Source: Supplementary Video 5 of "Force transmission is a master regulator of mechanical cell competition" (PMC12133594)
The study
The authors mix epithelial cell types that differ in the strength of their cell-cell adhesion, film how they compete for space, and measure the mechanical forces and stresses in the layer.

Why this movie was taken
It is a check, by laser cutting, of stress measurements made by other methods. Wild-type (WT) MDCK cells expressing CAAX-GFP (membrane marker) and MDCK cells lacking E-cadherin (E-cad KO) expressing LifeAct-EGFP (actin marker) were grown together on glass to confluence. Both markers appear in the same grey channel; printed labels mark the WT area (blue text) and the E-cad KO area (green text). A pulsed ultraviolet laser (355 nm) was focused for 1 s to make a hole about 3-4 cells in size within the WT cluster. The magenta line shows the ablation area. Spinning-disc microscopy, single panel, one frame every 5 s; the printed clock runs from -10 s to 180 s, with negative times before ablation. Scale bar 50 µm.

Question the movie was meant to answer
How do the edges of the ablated region in the WT cluster move, if at all, after the cut, and what does this say about the mechanical state of the WT cells?

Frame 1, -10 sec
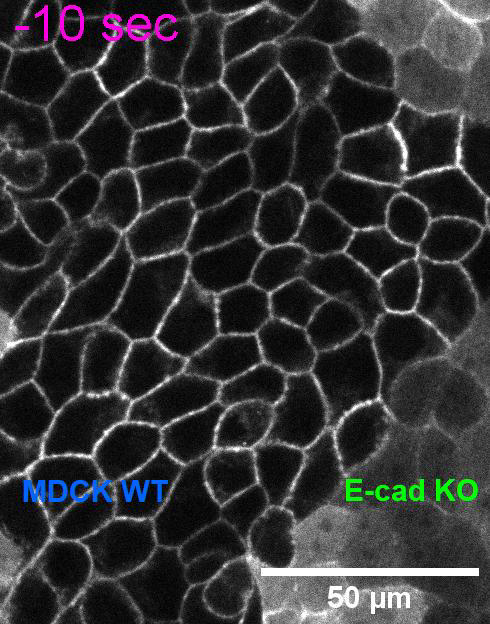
Two MDCK populations share this confluent layer and press or pull on each other across a common border. In the wild-type (WT) cells, E-cadherin joins neighbours and couples their actomyosin cortices through catenins, so force passes from cell to cell. The cells lacking E-cadherin (E-cad KO) have weaker adhesion and probably transmit force differently, though other cadherins may still hold them together.

The layer is still intact, ten seconds before the cut. CAAX-GFP outlines the WT cells as a gap-free mosaic of polygons, mostly 10-16 µm across, with no hole or extruding cell evident in the cluster's centre. Some junctions are straight and others bowed, so neighbouring cells probably differ in tension or pressure, but shape alone cannot tell whether the cluster is stretched or squeezed. The KO cells along its flank show diffuse LifeAct signal with faint borders; because the two markers differ, this contrast does not compare junction strength.

Destroying a patch three or four WT cells wide will remove its mechanical support. A layer under tension should recoil outward, one under compression should push into the gap, and one near zero stress should barely move. The first seconds will be most telling, since over minutes active wound closure can also draw edges inward.

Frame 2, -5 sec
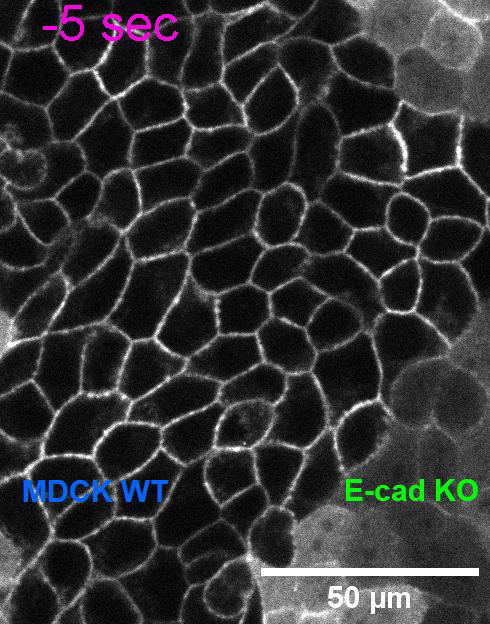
The WT layer is close to mechanical balance on this timescale: over five seconds the CAAX-GFP junctions and the vertices where cells meet keep their positions, bowed borders keep their curvature, and the boundary with the E-cad KO cells does not visibly shift. Forces on each junction must therefore nearly cancel. That does not mean they are small, because a stretched or squeezed layer can look equally still while neighbouring cells and their attachments to the glass hold the load.

This stillness sets the baseline for the cut. Competition between the two populations and ordinary cortical remodelling probably move these borders over minutes to hours, too slowly to show here. A clear displacement of the wound edge in the first frames after ablation could therefore be attributed to the cut rather than to drift already under way.

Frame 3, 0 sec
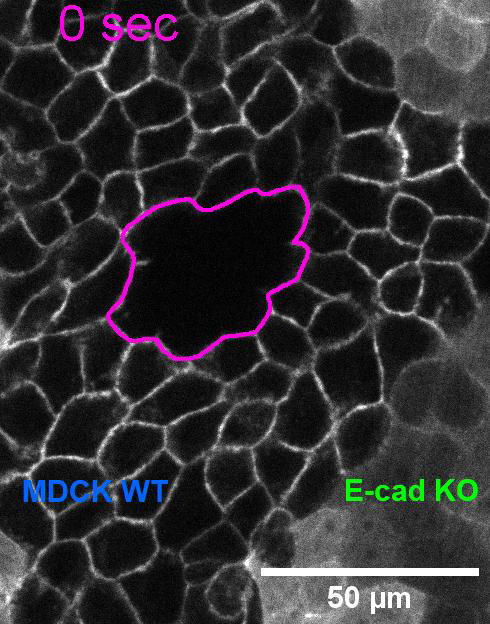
The laser has removed a patch of WT cells from the marker's view and, if the cells were truly cut, their pull or push on the neighbours. Eight cells lose nearly all their CAAX-GFP outlines between the two frames, so the patch is about three cells across. A stub about 4 µm long on the flank away from the KO cells lies along a former junction between two targeted cells; it may be severed or simply less bleached. Bleaching alone could also erase the marker, so later edge movement is the better test of a real mechanical cut.

The surviving neighbours border the gap largely along the old outlines of the lost cells, and most surrounding vertices stay within about a micrometre of their previous positions. This first frame therefore shows no clear outward recoil, as strong tension might produce, but no definite inward push either. WT and KO borders also lose sharpness across the whole field at this step, far from the cut too, so the image plane probably shifted slightly and submicrometre displacements cannot be trusted. How long after the pulse it was taken is unknown, and drag from the glass and the cells' own viscosity probably slow any relaxation.

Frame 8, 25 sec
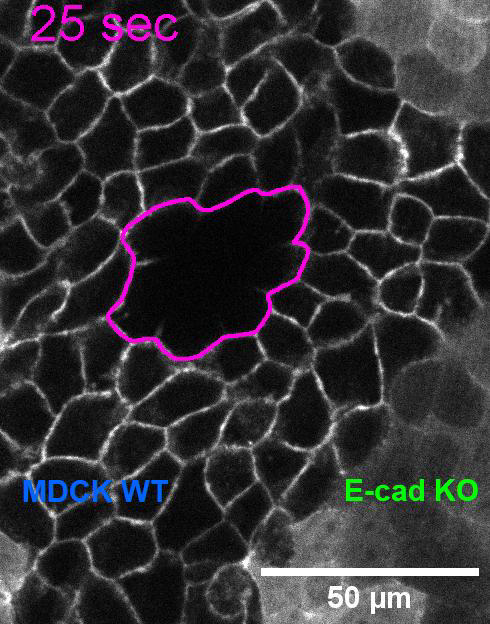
The WT cells around the cut neither spring back nor close in measurably over these 25 s: the neighbours still meet the original ablation outline, and their outer vertices and bowed junctions stay within about a micrometre. In other epithelia, a layer under strong tension usually opens within seconds of such a cut, so strong tension looks unlikely here. Low stress or compression relaxing slowly against drag from the glass both remain possible.

The change is at the rim, where faint CAAX-GFP spurs appear or lengthen at several cusps between the lost cells, the clearest from about 4 to 5-6 µm, while the edge stays put. They point inward along former junctions. One reading is that unbleached CAAX-GFP is diffusing along membrane that survived the pulse. CAAX-GFP sits on the inner face of the plasma membrane and cannot cross between cells, so the marker would have to come from the targeted cells' own unbleached membrane at the rim, and some of those cells, or their membranes, would still be in place. Early protrusion or membrane drawn in by the neighbours could look similar, so mechanical removal of the whole patch is not yet proven.

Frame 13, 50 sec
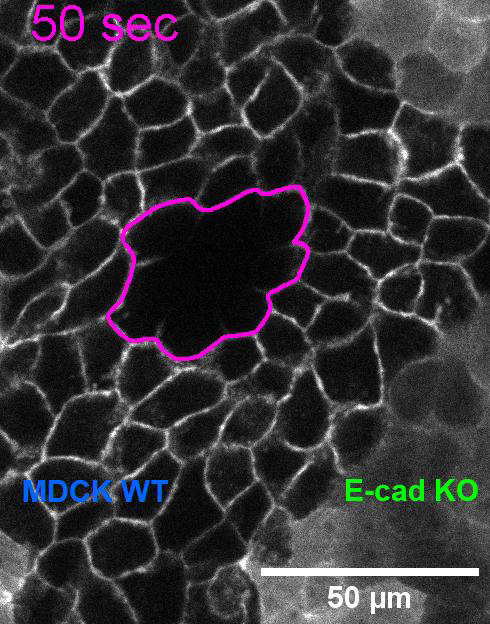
The WT cells around the wound still hold their shape 50 s after the cut: the bordering cells stay at the original ablation outline, and most junctions and vertices in the rows behind keep their positions to within about a micrometre. Continued absence of opening further weakens the case for strong tension, but without measurable inward movement compression is not shown either.

At the rim, the CAAX-GFP spurs grow slightly and become easier to see. The clearest, on the flank away from the KO cells, is now about 6 µm long, and faint ones show at other cusps. They stay thin, fixed at their bases and aligned with junctions between the lost cells, while the cell fronts between them do not advance. That pattern favours marker diffusing into membrane that outlasted the pulse over crawling lamellipodia. If membrane did survive, the ablated cells may still partly fill the gap and resist closure.

The cluster is less quiet at its border with the KO cells. A WT cell wedged against them is losing its outline, and a nearby contact between two WT cells shortens by about a micrometre from its KO end. KO cells moving over them, WT cells withdrawing or a change of height would all look like this.

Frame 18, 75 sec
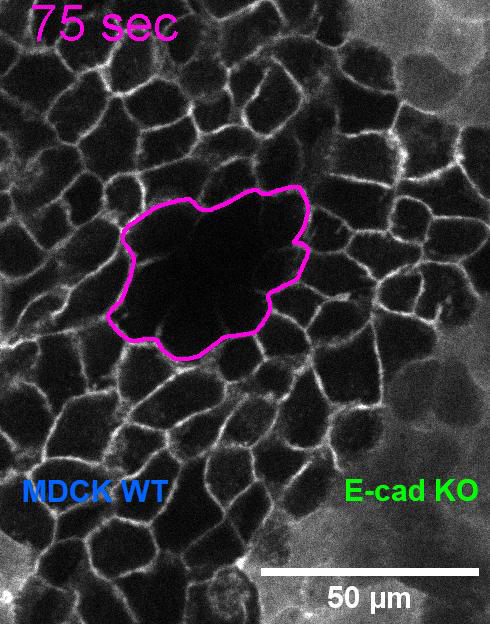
The WT cells bordering the wound remain mechanically quiet 75 s after the cut: they still follow the original ablation outline, and most junctions behind them move less than about a micrometre. The edge shows no delayed opening, so slow recoil from appreciable tension now looks less likely too. The cells have not pushed in measurably either, so this interval does not separate low stress from compression held back by adhesion to the glass or by remains of the ablated cells.

CAAX-GFP continues to return inside the patch. The clearest spur, on the flank away from the KO cells, reaches about 7 µm, and faint curved borders now outline several lobes on the KO-facing side, with a slight haze inside them. These borders lie on the targeted cells' former junctions while the fronts between them stay put, so they are most likely membranes of those cells refilling with marker. I see no advancing lamellipodium or tightening edge that would indicate active closure.

Farther out, the cluster does change. At the KO border, the contact between two WT cells has shortened by about 4 µm since the cut, mostly in this interval, and the wedged WT cell there has lost its outline as LifeAct signal takes its place. KO cells spreading over or under WT cells is a likely cause, but withdrawal or a change of height is possible. Beside the rim nearest the upper KO cells, a WT cell spreads about 2 µm over an elongated neighbour whose outline was already weak before the cut.

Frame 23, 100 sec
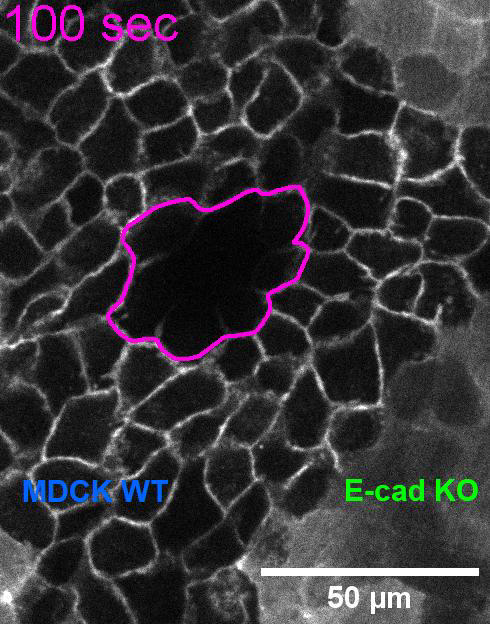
The WT layer still shows no recoil between 75 and 100 s, and rows behind the rim hold to within about a micrometre. Right at the wound edge, however, inward movement is just beginning: on the flank away from the KO cells, a bright strip of CAAX-GFP starts to emerge from beneath the drawn outline at about 95 s and reaches roughly half a micrometre inside it, and part of the KO-facing rim brightens too. The strip runs along the edge between the spurs, where the targeted cells had no junction, so it is probably membrane of the surviving neighbours. Toward the KO border, one faint junction bows slightly, but it lies several cells from the wound and its vertices stay put, so local remodelling is likelier than a response to the cut.

The clearest CAAX-GFP spur, away from the KO cells, is barely longer, at about 7.5 µm. Its growth has slowed, as diffusion from a fixed source would, but it was already about 4 µm long just after the cut, so its length gives no reliable diffusion coefficient. Farnesylated GFP-PRL-1 diffuses in the plasma membrane at about 1 µm² per second (PMC7793866), fast enough to cover several micrometres in this time. Faint, imprecise tips make this supportive of surviving membrane, not proof.

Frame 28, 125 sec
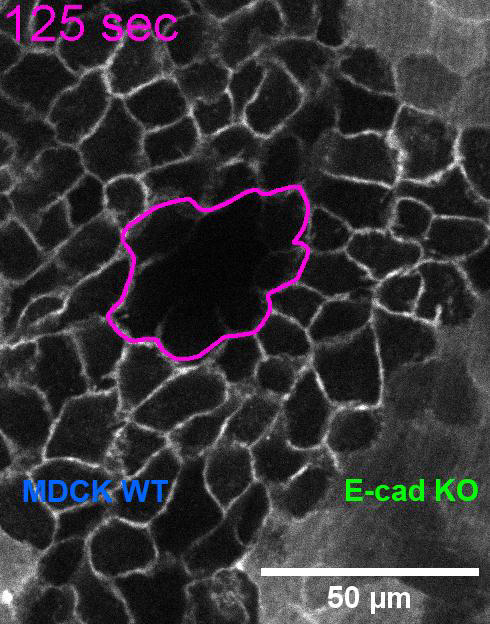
WT cells on the flank away from the KO cells are now advancing into the wound. Bright, broad CAAX-GFP strips have moved about 1.5 µm inside the ablation outline there and at the adjoining upper edge, and thinner ones show along part of the KO-facing rim. They are far brighter than the bleached patch and follow the rim rather than former junctions, so they most likely belong to unbleached neighbours. Their flat, scalloped form and late start look like thin lamellipodia, which MDCK neighbours are known to extend beneath laser-killed cells (PMC7810754); slow expansion of squeezed cells is also possible. Other stretches of rim do not move, no part recoils, and most rows behind hold to within about a micrometre.

The longest CAAX-GFP spur stays at about 7.5 µm, and the outer lobes of the patch are slightly hazier than its centre, as expected if targeted cells remain and refill with marker from their own rim membrane. Such cells could still bear load.

Near the KO border, the faint bowed junction has curved further into a hook while the vertices around it stay put. Its isolation still favours local cortical remodelling over release of layer stress.

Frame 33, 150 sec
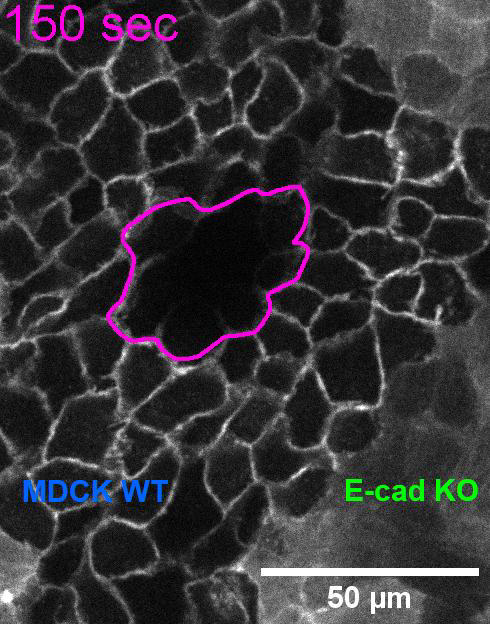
The WT cells keep moving into the wound along part of its rim. By 150 s the bright CAAX-GFP strips on the flank away from the KO cells reach about 2-3 µm inside the ablation outline, an advance of roughly 2-4 µm per minute since 100 s, and smaller ones, about a micrometre deep, line parts of the KO-facing edge. Passive recoil from substantial tension would normally have shown by now and none has, so tension looks low here. The advance fits neighbours pushing in under compression, but its delay of more than a minute and its thin, uneven form fit active lamellipodia at least as well.

The fainter CAAX-GFP borders deeper in the patch are different. They follow the sides of former cells, the longest about 8 µm, and hardly change, so they most likely mark surviving membranes of targeted cells that the neighbours now spread over or under.

Just outside the rim on the lower flank, CAAX-GFP stays bright between two neighbours, probably membrane folding or overlapping, without advancing into the patch. The hooked junction near the KO border has largely stopped changing, as a local rearrangement would.

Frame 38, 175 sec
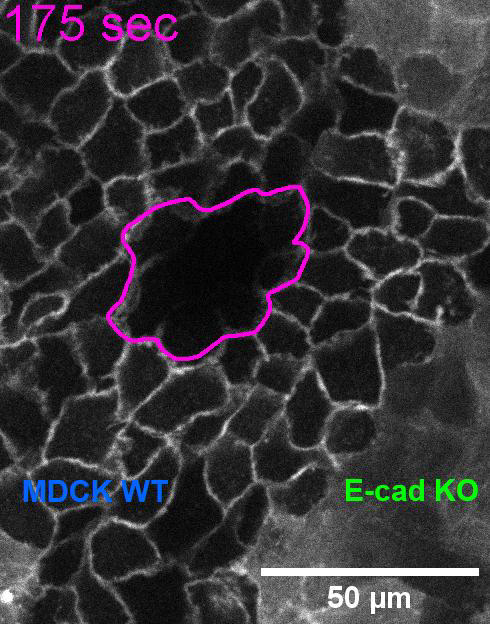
Almost three minutes after the cut, the WT cells have not been pulled back anywhere, and on the flank away from the KO cells they have moved in. The bright CAAX-GFP strips there now lie about 2.5-3.5 µm inside the ablation outline and are slowing, and smaller strips remain on parts of the KO-facing rim. The rows behind them follow only weakly, mostly within about a micrometre, so most of this movement is thin membrane spreading at the edge rather than whole cells shifting. This argues against appreciable tension and is compatible with compressed WT cells, but it does not demonstrate compression, because crawling neighbours would look the same. The sign of the stress has to come from the independent measurements.

Within the patch, faint CAAX-GFP borders along the lobes persist without clearly lengthening, as surviving membrane of targeted cells would. Those cells could slow the neighbours' advance. The brighter contact just below the rim persists without advancing into the patch, and the hooked junction near the KO border is nearly unchanged, so both look like local remodelling.

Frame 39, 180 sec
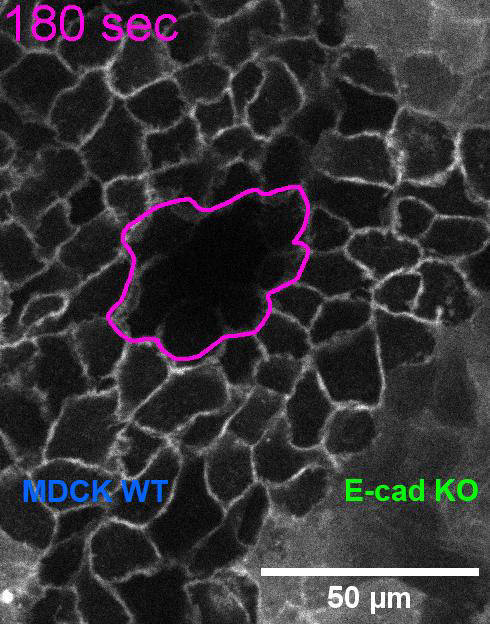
The WT layer did not visibly change over these last five seconds. The strips of neighbouring membrane still lie inside the ablation outline on the flank away from the KO cells, the junctions and vertices behind them stay in place out to the E-cad KO border, and the faint CAAX-GFP borders within the patch neither lengthen nor brighten beyond frame noise. The contact just below the rim is also unchanged.

Had these cells been under appreciable tension, their neighbours should have retracted well before now. Instead the rim has either stayed put or gained up to about 3.5 µm, which argues for low or compressive stress, in line with WT cells being squeezed if the other measurements show that. This movie cannot supply the sign alone: the advance began more than a minute after the cut and may be driven by active lamellipodia, and targeted cells that may remain in place could have held back an earlier push.

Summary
E-cadherin lets WT cells share force across their junctions. The cut tests whether that force pulls or pushes. At -10 and -5 s the WT cluster was a steady mosaic. By 0 s eight cells had lost their CAAX-GFP outlines. The hole never opened.

For about 90 s the wound edge stayed at the ablation outline, while faint CAAX-GFP spurs and, by 75 s, curved borders returned along the targeted cells' former junctions. From about 95 s, bright membrane of neighbouring WT cells advanced inside the outline, mainly on the flank away from the KO cells, where it reached about 2.5-3.5 µm by 180 s and slowed. Parts of the KO-facing rim gained about 1-1.5 µm and other stretches nothing. Rows behind followed weakly: a median of about 1 µm near the upper rim, about half that on the flank away from the KO cells, and near zero elsewhere, with few places reaching 2 µm. Slight drift and a small change of focus at the cut limit these smaller values.

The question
The movie answers this partly. The edges do not retract at any time up to 180 s, which argues against appreciable tension in the WT cells. In the companion cut of an E-cad KO cluster, one side of the rim opened by up to about 2.5 µm within 90 s, although dim targeted cells were still visible there. So such remains need not prevent recoil, and the lack of opening in the WT cluster is informative. The WT rim then moves inward. This fits compressed cells expanding into freed space, but the delay of about 95 s, the thin uneven sheets and the weak movement of rows behind fit active lamellipodia at least as well; MDCK neighbours are known to extend these beneath laser-killed cells (PMC7810754). The KO movie ends at 90 s, before the WT advance begins, so it cannot show whether late advance is specific to WT cells. Low or compressive stress is supported; compression is neither proven nor measured here.

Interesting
First, two kinds of membrane enter the patch. Faint borders (from 25 s) lie on old junctions and are probably targeted cells' membranes refilling with their own marker. Bright strips (from about 95 s) follow the rim and probably belong to neighbours. Confidence is high for the two patterns, moderate for their owners. Mosaic labelling with a second membrane colour and a dye for dead cells would test this.

Second, the WT border with the KO cells gives way in places. One wedged WT cell loses its outline between 0 and 75 s, and a nearby contact between two WT cells shortens by about 4 µm from its KO end. KO cells may be spreading over or under WT cells, or the WT cells may be withdrawing, extruding or leaving focus. Confidence is moderate for the change, low for the cause. Z-stacks and uncut controls would help.

Third, beside the rim nearest the upper KO cells, an elongated WT cell, already weakly outlined before the cut, narrows as a neighbour spreads about 5-6 µm across it by 180 s. This may be spreading under a cell that is leaving the layer. Confidence is moderate for the widening, low for the mechanism. Imaging cell volume and basal protrusions, with and without Arp2/3 or Rac inhibition, could separate passive expansion from crawling.

